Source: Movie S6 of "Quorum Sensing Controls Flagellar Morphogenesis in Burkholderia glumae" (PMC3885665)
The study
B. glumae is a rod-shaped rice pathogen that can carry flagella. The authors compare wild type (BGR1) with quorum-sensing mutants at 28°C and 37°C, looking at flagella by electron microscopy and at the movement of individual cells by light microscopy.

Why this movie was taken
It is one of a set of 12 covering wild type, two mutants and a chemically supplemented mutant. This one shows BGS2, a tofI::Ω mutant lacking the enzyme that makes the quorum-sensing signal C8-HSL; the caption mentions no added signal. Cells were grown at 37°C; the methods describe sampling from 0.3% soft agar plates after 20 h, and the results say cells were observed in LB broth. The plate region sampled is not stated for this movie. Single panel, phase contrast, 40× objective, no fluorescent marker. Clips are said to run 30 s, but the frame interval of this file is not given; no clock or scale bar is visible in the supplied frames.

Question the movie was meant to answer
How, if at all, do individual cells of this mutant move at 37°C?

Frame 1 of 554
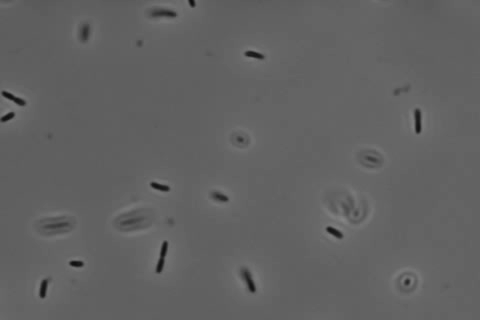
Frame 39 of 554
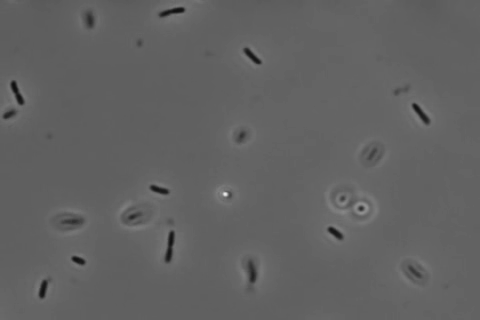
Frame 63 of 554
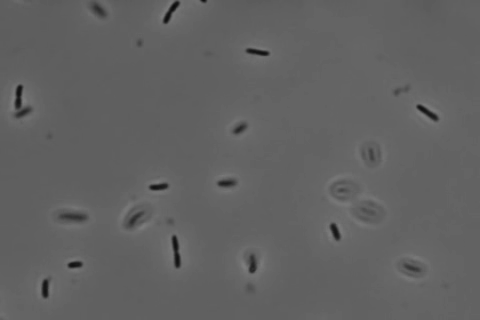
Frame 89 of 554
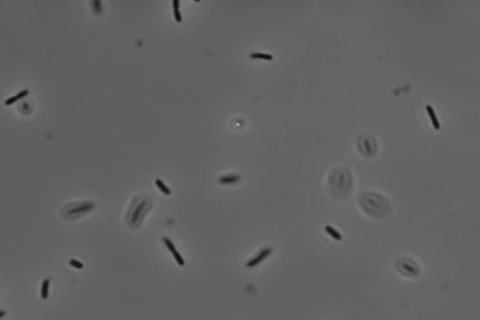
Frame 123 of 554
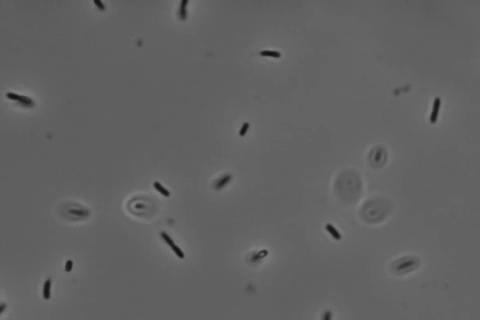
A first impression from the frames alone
One rod advances in holds and slips instead of drifting smoothly. Seen: from frame 1 to about 239 this rod keeps its centre within a fraction of a body length while turning roughly a right angle. It then shifts, lingers around 263-300, shifts again to a second resting place around 343-411, and after a move at about 426-453 stays put to the end. Its net travel is almost purely sideways, whereas the nearby waisted pair, also sharp, moves both sideways and up. Inference: intermittent adhesion at one point that permits rotation, giving stick-slip motion under the weak current. This is a third kind of behaviour beside free drift and lasting attachment, and my notes missed it. Pauses in a random walk near a no-slip surface could look similar.

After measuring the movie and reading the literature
One rod lingers once, then drifts randomly
One non-swimming bacterium of 14 tracked loose cells stayed almost in place for the first two-fifths of the clip and then drifted off, but repeated sticking and slipping is not shown, and once all cells are counted even the first pause could be chance.

Two tests that the claim needs came out against it or cannot be run. Corrected for the 14 non-anchored cells tracked, the best holding window of this rod has p=0.14. Contact with the glass, the supposed cause, cannot be seen in phase contrast.

The question is whether one short rod of a mostly aflagellate quorum-sensing mutant advances by repeated sticking and slipping. I tracked it and its neighbours through all 554 frames.

The first pause is visible. Over frames 1-239 the rod's centre stays within 7 by 8 px, less than half its 20 px length, while its angle wanders through 125 degrees. Its mean squared displacement flattens near 12 px2; two anchored rods flatten near 4, and the waisted pair does not flatten. Neighbours on average drift in this period; this rod does not, then joins the sideways current. However, one other free cell, c12, drifted just as little over these frames. Fixed debris stays put, so the stage is not responsible.

A random walk gives so compact a stretch with probability 0.0002-0.003, or 0.026 under the least favourable settings, for one cell. The window search gives p=0.010 for one cell. A change in diffusion and drift explains most of that gain; an elastic restraint adds little (p=0.17). A loose contact that let go is still the leading story at about 45%, with chance close behind and a height change possible.

The later pauses fail. At 263-300, 343-411 and 453-554 the spread is compatible with a random walk (p=0.12, 0.28, 0.09, uncorrected), and no window after release is unusual. The search of the remainder gives p=0.29, while the same search finds both anchored rods. Holds and slips, in the plural, are not supported, nor is an off-centre pivot.

In the other aflagellate movie, S12, 4 of 19 tracks pass p<0.05 singly. The strongest is probably an edge artefact, the other three do not survive correction, and none shows repeated stick-slip.

The paper calls these cells nonmotile and plots only 2-s tracks; a text search for adhesion or drift found nothing. Confined Brownian motion of bacteria on glass is known. What remains is at most one loosely held cell that came free: ordinary, and of low interest.

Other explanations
1. Brownian motion with drift, the pause being the most extreme of 14 free cells: about 38%. For: corrected scan p=0.14; Rg p up to 0.026 under the least favourable null. Against: Rg p=0.0002-0.003 under the other nulls, which would mostly survive correction.
2. Height change (lower, slower and more drag, then higher): about 14%. For: a change of diffusion and drift alone fits nearly as well (LLR 11.6 of 16.1, p=0.009); rotation is slower early (lag-4 rotational MSD 108, then 217 and 267 deg2), though it is 144 at the end. Against: darkness changes little (50, later 52-54) and MSD flattens, which drag alone does not predict. Height was not measured.
3. Repeated stick-slip at several points (first reader): about 2%. Against: no significant change point after release.
4. Contact with the blurred neighbour, or tracking error: about 1%. They overlap in projection near frames 213-221 and 389-420, but the neighbour is defocused, so at another height. A nudge at release cannot be tested.
5. Flagellar activity: very small. 7 of 100 BGS2 cells carried flagella at 37°C; no directed run seen.

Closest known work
Nearest opened: PMC5491521 (passages read). Same: bacteria on glass show confined Brownian motion, MSD levelling off, attributed to reversibly binding tethers. Different: cocci, nanometre amplitudes, and whole-cell adhesion irreversible. Left as new: at most one B. glumae rod with a larger excursion that came free, not significant after correction.
PMC8755817 (passages read): a poorly motile E. coli near a surface shows linear Brownian MSD; the paper cites others' transient adhesion events. Different: species, no hold-and-release analysis of single cells.
PMC4718715 (passages read): colloids leave shallow energy wells by Brownian diffusion. Different: particles in columns at low ionic strength, unlike LB.
PMC4256016 and PMC3683016: search results only, not opened.
Searches for this in B. glumae or similar found nothing closer.

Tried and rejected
Stage drift, duplicate or spliced frames in the main movie: absent. Off-centre pivot: best offset 0 px. Later holds: within Brownian expectation. c12 as a second release case: scan p=0.25, local Rg p=0.013, not counted. c3: the p=0.003 in a check came from interpolating a long gap; without it p=0.10. S12 #0: probable edge artefact. Debris at the hold site: not informative, a blurred cell covers it later. Physical units: no frame interval or scale. A check gave nothing.

